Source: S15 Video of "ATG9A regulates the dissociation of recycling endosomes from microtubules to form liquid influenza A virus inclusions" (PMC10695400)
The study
The authors infect human lung epithelial A549 cells with influenza A virus (PR8 strain) and study how viral inclusions, cytosolic condensates that hold the viral genome segments (vRNPs), form and move, and whether the host protein ATG9A plays a part.

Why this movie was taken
It is the control in a live-imaging set comparing cells with and without ATG9A. The cell got non-targeting siRNA for 48 h, then PR8 virus whose PA protein (a vRNP subunit) is fused to mNeonGreen, at MOI 10. Magenta: PA-mNeonGreen, used to track vRNPs and viral inclusions. Green: microtubules, SiR-Tubulin dye. The caption says DMSO (vehicle) was added at 8 h for 2 h and filming was at 10 h after infection; the figure legend for this panel says 8 h. One panel, spinning disk confocal; a thin white box marks a region with viral inclusions. The printed clock runs 00:00 to 01:59 (apparently min:s) over 120 frames, about 1 s apart; the caption says 2 s per frame. Scale bar 10 µm.

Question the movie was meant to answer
What shape do viral inclusions have in a control infected cell, and how do they move relative to microtubules?

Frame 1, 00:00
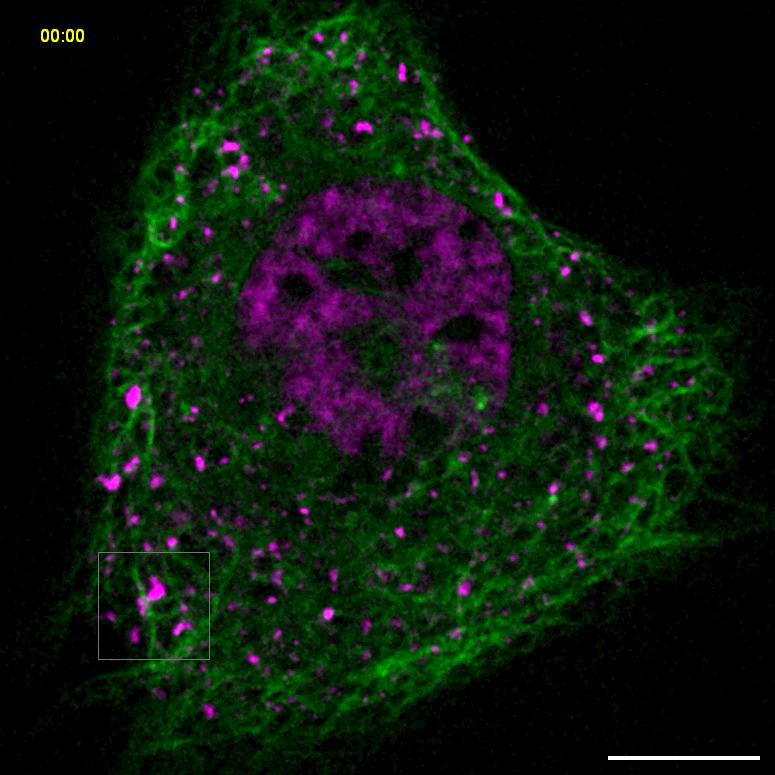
This A549 cell is well into influenza infection: viral polymerase has built up in the nucleus and PA-bearing material has already reached the cytosol. PA, one of the three polymerase subunits, is known to be imported into the nucleus, where viral RNA is transcribed and replicated. PA-mNeonGreen fills the nucleoplasm here in a patchy pattern, sparing rounded areas that are probably nucleoli. From other work, progeny vRNPs leave the nucleus, bind Rab11 on recycling membranes and gather in liquid-like condensates near ER exit sites (PMC6456594), where the eight segments are thought to assemble before reaching the plasma membrane. The cytosolic PA puncta fit these inclusions, though PA alone cannot prove that each contains complete vRNPs.

Inclusions are scattered through the whole cytoplasm. Most are compact and well under a micrometre, while a few reach over a micrometre or look irregular, perhaps as neighbours touch or fuse. Near the upper left margin, several PA bodies sit around a round space about 1.5 µm across that is empty of PA and poor in tubulin, so they may lie on a vesicle or organelle. Microtubules are clearest as curved, bundled filaments near the cell margins. In the boxed region, a large irregular inclusion and an elongated one lie against a microtubule, which suggests attachment but could be chance overlap.

With ATG9A present, this control sets the baseline: do inclusions stay compact, and do they travel along microtubules, stay tethered or jostle at random? One frame cannot tell.

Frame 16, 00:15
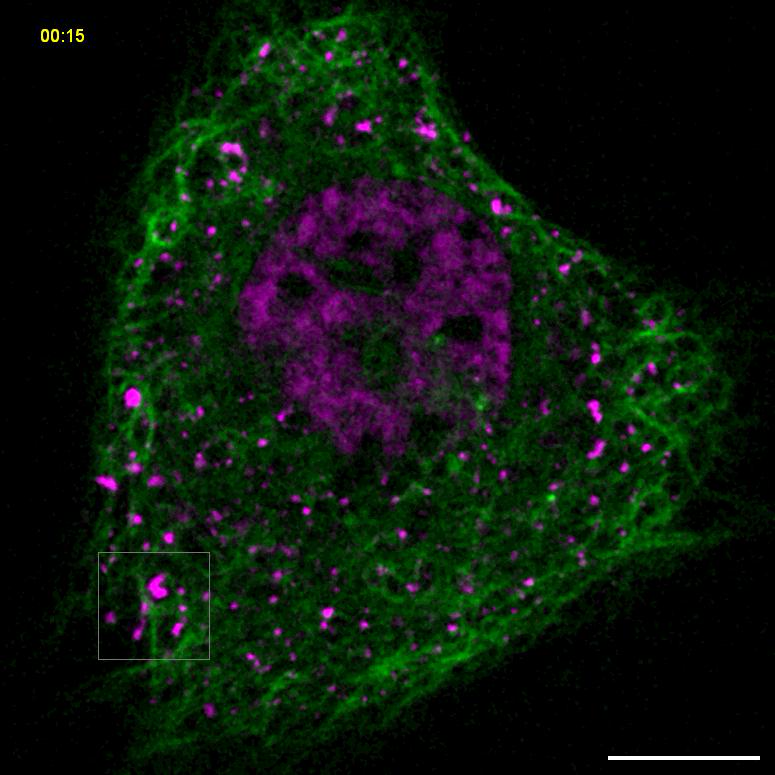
Over these 15 s the larger inclusions mostly stay in place while changing shape, so they look deformable and locally held rather than shipped across the cell. In the boxed region, the large inclusion goes from an irregular body to a more compact one, then becomes lobed and finally C-shaped, yet it stays beside the same microtubule, within about a micrometre of its start. Continued contact makes tethering more plausible than chance overlap, though it doesn't prove it. The big inclusion at the cell's left edge goes from elongated to nearly round, as a liquid-like condensate relaxing under surface tension would.

Near the upper left margin, PA bodies keep outlining the same round space, sliding and stretching into arcs along its rim, so inclusions there are probably spread on a curved membrane. Toward the opposite margin, above the nucleus, a loose cluster of puncta draws together within about 7 s and then partly loosens again. Many smaller puncta change position or drop out of the optical section, so they are more mobile, but I can't assign long directed runs to microtubules. The nuclear PA pattern is essentially unchanged, as expected over seconds.

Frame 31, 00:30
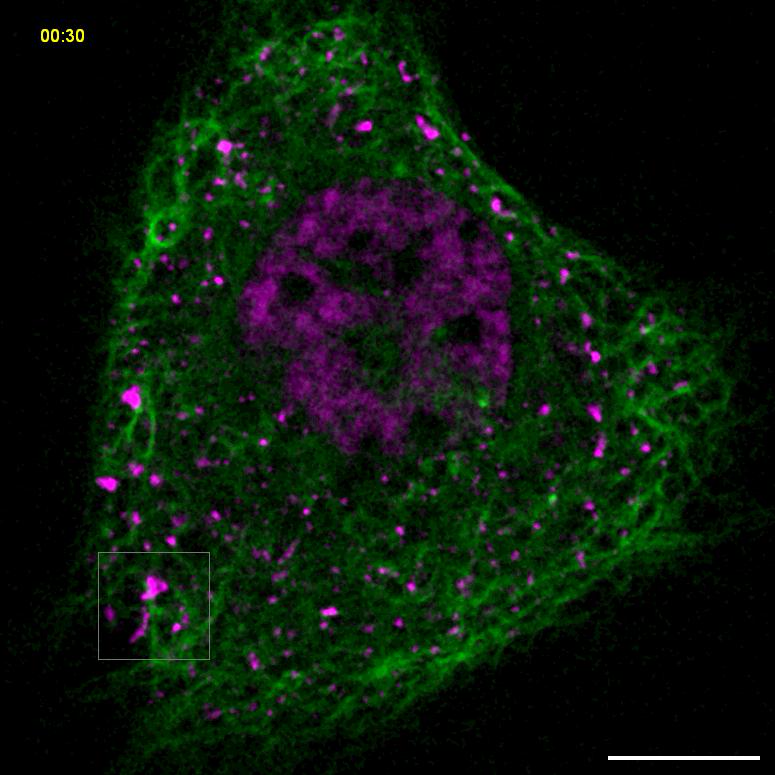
The large inclusions keep cycling between compact and stretched shapes while staying in place, and some now join neighbours, so material that can relax is also being rearranged. In the boxed region, the C-shaped inclusion closes into a compact body within about 2 s, stays mostly compact with small changes of outline, then becomes angular and branched by 00:30. Below it, separate puncta come to look like a thin strand, about 2 µm long, reaching toward the inclusion beside the microtubule. That could be small inclusions lining up on a shared track or membrane, or material being drawn out.

The rounded inclusion at the left edge turns angular while still sitting on its forked microtubule, so its earlier rounding was temporary. Surface tension alone would not reverse rounding, so some outside force probably acts, although rotation or movement through the optical section could contribute. Along the opposite margin, a small PA spot meets the end of a larger inclusion at about 00:22–00:24, making a rod about 2 µm long roughly parallel to the microtubules. The rod's area matches the two together, so this is fusion or close contact rather than one droplet stretching. Near the upper left margin the PA ring breaks up: its upper arc rounds into a compact body by about 00:24, leaving puncta along the rest of the rim. I see no clear long-range run.

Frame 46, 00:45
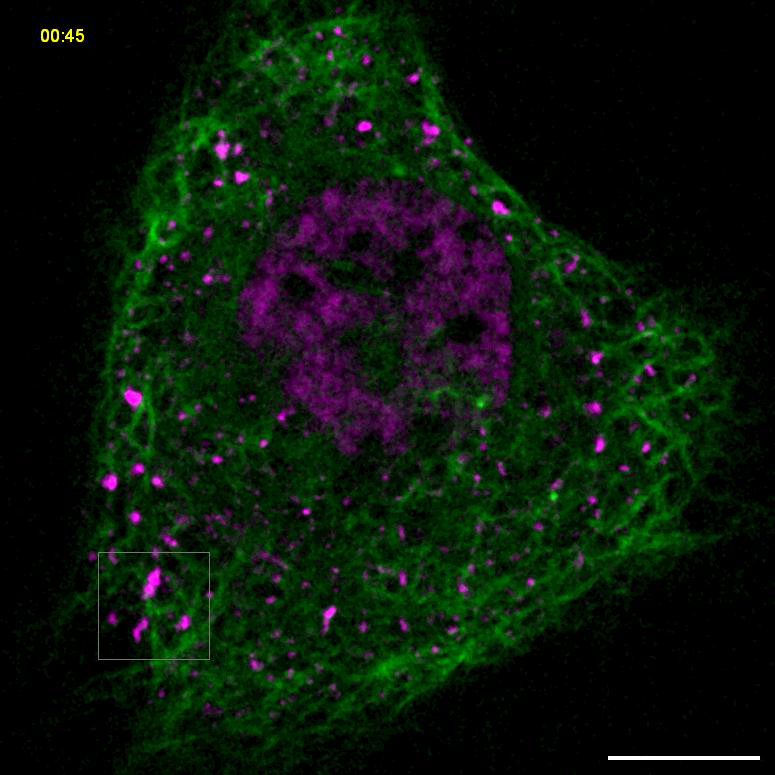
The larger inclusions relax and stretch again without leaving their sites, and several gain or lose small neighbours, as expected of locally held, deformable condensates that exchange material. In the boxed region, the side arm of the branched inclusion becomes a separate-looking spot at 00:32–00:35 and is gone by about 00:38, possibly a brief fission. The inclusion then passes through hooked and angular shapes to end as a roughly 2 µm rod, still beside the microtubule. The strand below shortens into a separate, lobed body, so its apparent reach toward the inclusion produced no visible lasting merger.

The inclusion on the forked microtubule smooths from angular to compact, and the one below it near the cell edge rounds up too, consistent with surface tension. Below the nucleus, a short inclusion becomes linked by a thin tail, at about 00:37, to a small spot that had sat beneath it, and ends club-shaped and nearly 2 µm long. Its new area matches inclusion plus spot, so joining explains the tail better than one droplet being pulled out. Near the upper left margin, the bright upper inclusion loosens into neighbouring puncta, perhaps by splitting, while remnants of the ring's lower rim gather into a second compact body. Long runs along microtubules remain unproven.

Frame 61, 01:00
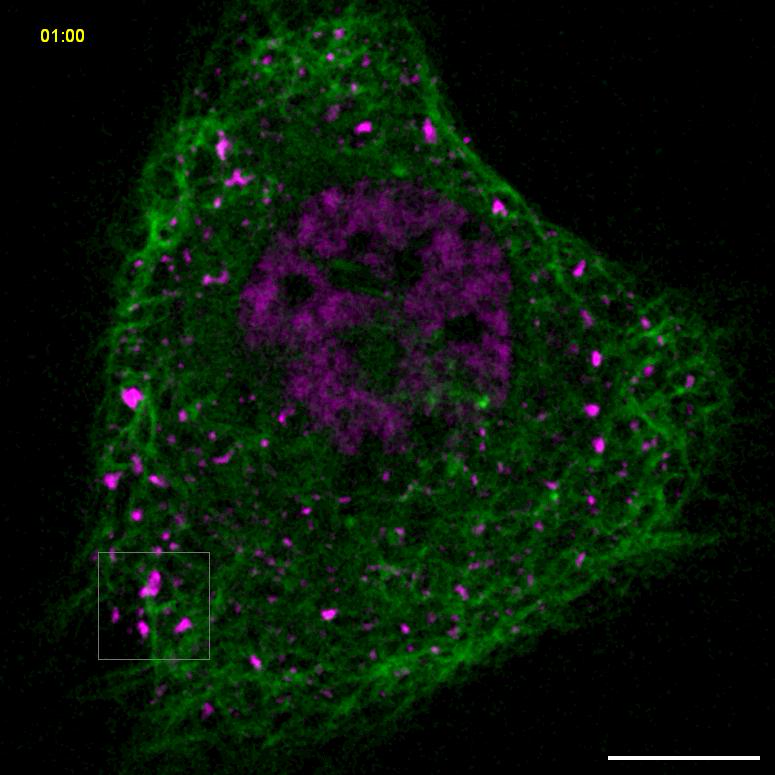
The large inclusions stay near their sites, and several now lose their stretched shapes, as expected of a liquid-like condensate rounding up when a pull eases. In the boxed region, the rod thickens into a stubby body by about 00:52, then becomes lobed and angular again beside the same microtubule. The lobed neighbour below it shortens within about 5 s and stays compact and separate. The club-shaped inclusion below the nucleus loses its tail at about 00:48, leaving a small dim spot where the tail had ended, regrows a short tail briefly, then settles into an oval. The link therefore probably parted, with only some of its material recoiling. On the forked microtubule, the inclusion extends toward the fork for a few seconds and recoils, which fits brief motor or membrane tugging, though tilt could mimic it.

Other inclusions deform in the opposite direction: one near the nucleus's lower left becomes a curved strand just over 1 µm long. Left of the nucleus, two PA bodies whose centres lie about 1 µm apart become bridged at 00:59–01:00, a possible start of fusion. Near the upper left margin, the loosened inclusion ends as one elongated body, weakening my suggestion that it split. Long directed transport is still not evident.

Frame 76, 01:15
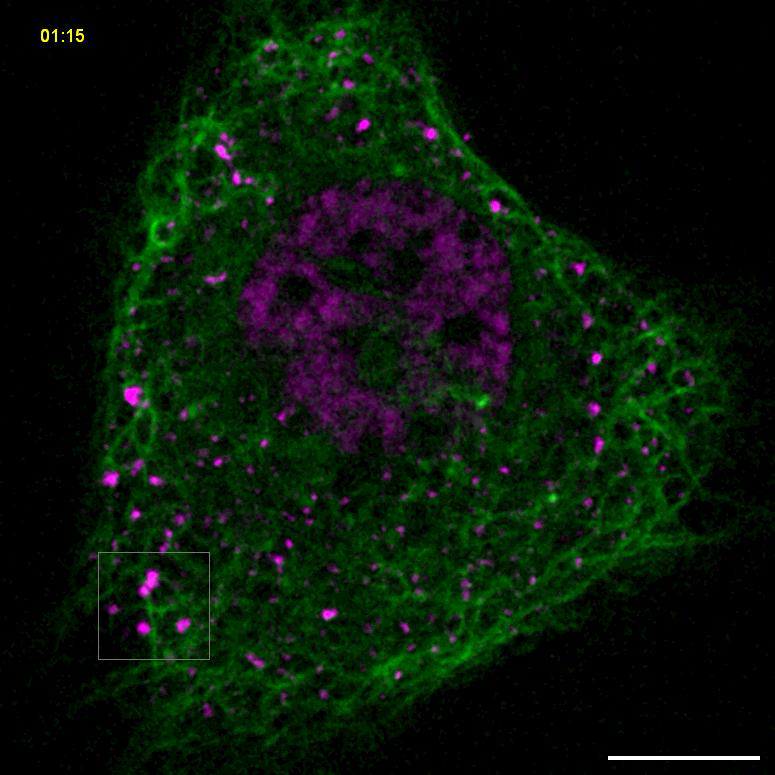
The large inclusions stay at their sites, and two of them spend the interval in contact without coalescing. Left of the nucleus, the bridged pair draws closer until about 01:04, then its two lobes separate and touch again several times, and at 01:15 they are joined in a body about 1.7 µm long. Liquid-like droplets would be expected to coalesce soon after full contact, so the lobes may be held apart by membranes, or may only overlap in projection. In the boxed region, the inclusion turns hooked by about 01:05, then draws out into two lobes joined by a narrower neck, still at the top of the same microtubule. This could be incipient fission, a stretched droplet, or two touching inclusions; no separation is visible. Its lower neighbour stretches for a few seconds and then rounds up, repeating the pull-and-relax pattern.

The inclusion at the fork holds its place beside the apex of a microtubule loop that also keeps its form, which fits attachment without proving it. The strand near the nucleus shortens after a brief re-extension, as expected for a liquid-like body. Smaller puncta rearrange extensively, but I still cannot trace a long directed run.

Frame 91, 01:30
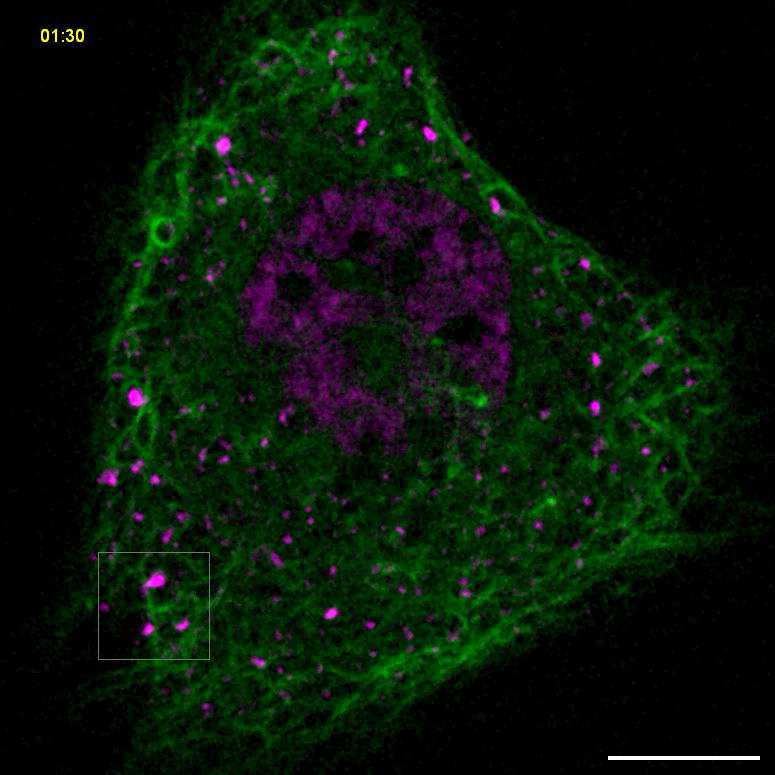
Two inclusions now fuse: left of the nucleus, the touching pair becomes a single rod by 01:16 and rounds into one compact body about 1 µm across by 01:20. Its PA signal stays close to that of the pair, as expected if material is conserved while surface tension shortens a liquid-like body. From about 01:21 the merged body dims and puts out short arms, so it may be re-dividing or leaving focus. In the boxed region, the two lobes also become one body with a short side tail by about 01:25, still at the top of the same microtubule. No daughter separated, so the earlier neck was probably a stretched droplet or two touching inclusions rather than fission under way. The inclusion on the fork loses its angular outline, and the elongated one near the upper left margin draws into a compact body, both consistent with surface tension.

Right of the box, dim PA signal forms an arch roughly 2 µm across at 01:18–01:20, then breaks into puncta, and a short curved strand reappears by 01:30. PA-bearing material may be lining a curved membrane or tubule, though several moving puncta could look the same. Long directed runs remain unseen.

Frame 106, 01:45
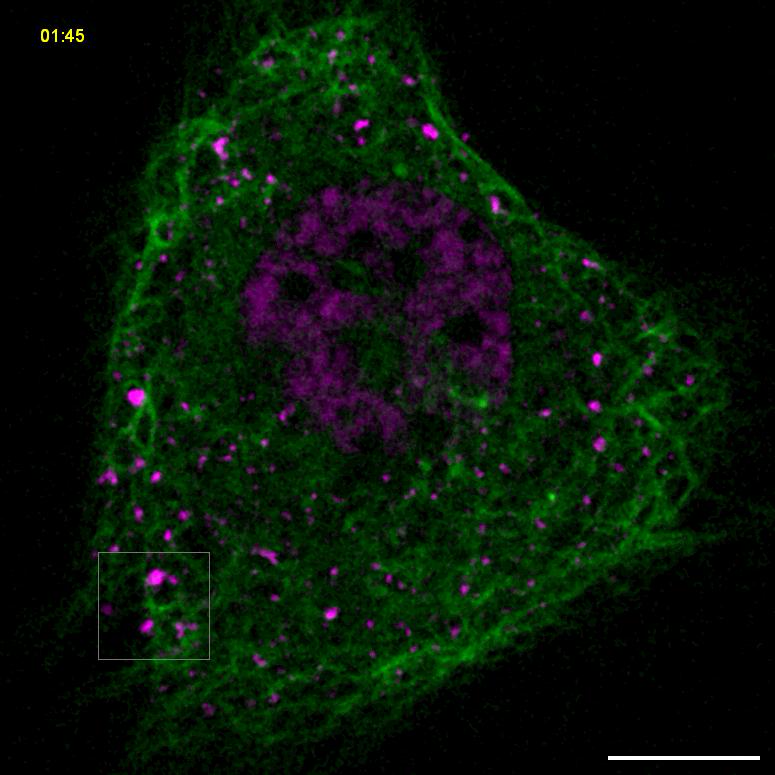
The large inclusions are still near their sites and switch between relaxed and pulled shapes within seconds, while some pairs join and part. In the boxed region, the inclusion absorbs or loses sight of its tail and is nearly round by 01:32–01:35, then turns angular and lobed by 01:42. By 01:45 a compact body remains above the same microtubule, with a small PA spot close to its side. That spot could be a fragment pulled off, a thinly connected lobe or a passing small inclusion. Its lower right neighbour loosens from one short body into a dimmer, branched cluster, while the lower left one stays compact. Left of the nucleus, the fused body divides into two at about 01:33–01:34, and both then fade by about 01:40, probably by leaving the optical section. Above the nucleus, an oval inclusion and a small spot beneath it link into a curved body about 2 µm long and part again several times.

The inclusion on the fork stays rounded, as expected with little net pull. Near the upper left margin, the compact inclusion elongates, rounds up by about 01:40 and is notched by 01:45, so its relaxations are temporary. Between the box and nucleus, a short PA body draws into a strand just over 1 µm long. Small puncta keep rearranging, but no long run along a microtubule can be followed.

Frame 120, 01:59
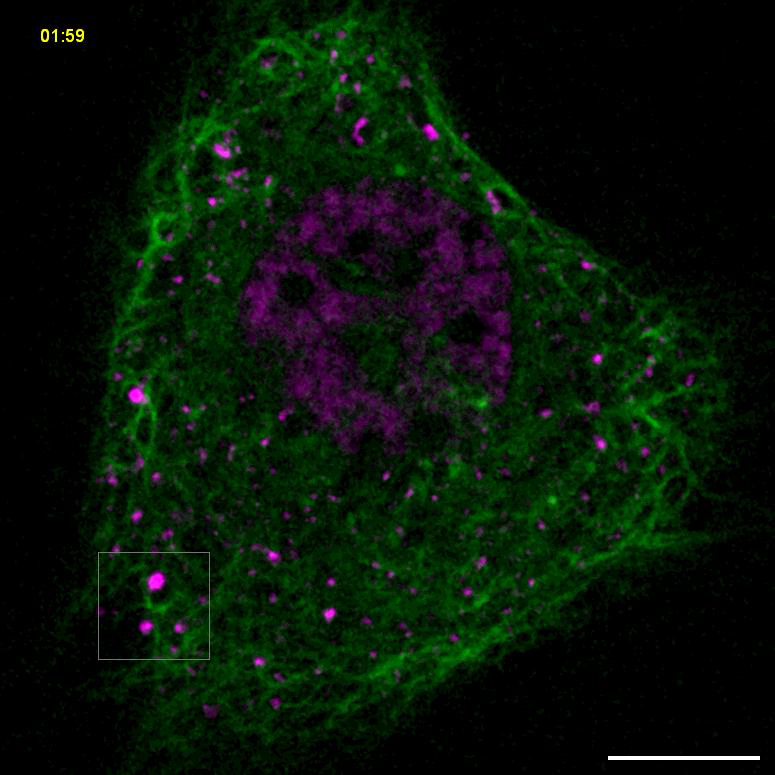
The large inclusions finish the movie still at their sites, behaving as deformable, liquid-like bodies that are held locally. In the boxed region, the small PA spot joins the main inclusion by about 01:50, and the combined body becomes a smooth oval within seconds. This fits recoil of a drawn-out lobe or fusion with a small inclusion, and weakens the idea of a lasting fragment. The lower right neighbour gathers from a branched cluster into a compact body, with a small spot left nearby.

Above the nucleus, the oval inclusion and the spot beneath it stay mostly apart, then meet again to form one curved body by 01:59. Its area matches the two together, so this is another joining rather than one droplet drawn out. The notched inclusion near the upper left margin opens into a V and then draws into an oval body with dimmer puncta around it. The inclusion on the fork stays compact.

Across two minutes, this ATG9A-containing cell mainly shows compact inclusions that deform briefly, move locally near microtubules, and repeatedly join or part from small neighbours. Contact with microtubules persists, but the movie cannot prove tethering or identify the force, and I could follow no long directed run.

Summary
In this infected A549 cell, PA enters the nucleus for viral RNA synthesis, and cytosolic PA puncta probably mark vRNPs gathered in liquid-like inclusions. From other work, Rab11 membranes help assemble these inclusions (PMC6456594). PA signal fades by about 40% through bleaching, but the nuclear pattern holds and the number of PA bodies in the section stays near 180 once fading is allowed for. The larger inclusions stayed near their sites but changed shape within seconds. The boxed one was irregular at 00:00, C-shaped by 00:15, branched at 00:30, a rod at 00:45, two-lobed by 01:15 and a compact oval at 01:59, shifting only about a micrometre. Inclusions also joined and parted: one pair left of the nucleus bridged at 01:00, fused and rounded by 01:20, then divided at about 01:33. Small spots joined larger bodies at 00:24, 00:37, 01:50 and 01:59. Outside forces, perhaps motors or membranes, seem to act against surface tension, though tilt and unresolved clusters explain some changes.

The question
This movie answers the question partly. Its shape evidence is fairly clear: most inclusions are small, compact and separate, and larger ones become lobed, elongated or joined to neighbours briefly before many round up again. Motion is less clear. Large inclusions stay beside microtubules and shift locally, but no long run could be followed. Steps above roughly 0.5 µm per frame could not be followed among so many puncta, so the fast, intermittent transport reported elsewhere (mean about 1.45 µm/s, PMC3120830) could be missed. The 120 frames fit the printed 1 s clock better if filming lasted 2 min, as the companion captions say. Holding may not need microtubules: in the companion nocodazole cell (S17), inclusions are fewer and up to about 7 µm², yet most also stay put, and those of similar size change outline about as fast. Elsewhere nocodazole did not increase stalling of PA puncta (PMC6946661), but greatly reduced fusion and fission (PMC6456594). These are single cells. ATG9A's role cannot be judged from this cell alone.

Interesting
1. PA bodies outline a round space about 1.5 µm across near the upper left margin (00:00–00:24), dark for PA and poor in tubulin; a dim arch appears right of the box at 01:18. Inclusions may spread on vesicles or organelles. The ring is clear, the membrane is a guess. A tubulin ring nearby lasts the whole movie and holds a PA spot until about 01:25. Test with ER, endosome and lipid droplet markers.

2. Nuclear PA patches and gaps barely move over two minutes, unlike cytosolic PA. Photobleaching studies elsewhere found the full polymerase slow in the nucleus, partly through RNA polymerase II (PMC2771073), but PA may simply fill the space nucleoli and dense chromatin leave. The stable pattern is clear, binding is a guess. Test with FRAP in infected cells plus DNA and nucleolar markers.

3. Inclusions stretch and round out of step, with no common rhythm among eight followed. Forces are probably local, with moderate confidence. Some pairs touch for many seconds before fusing, so membranes may slow coalescence. Test with fast volumetric imaging of Rab11 and ER, with acute motor inhibition.

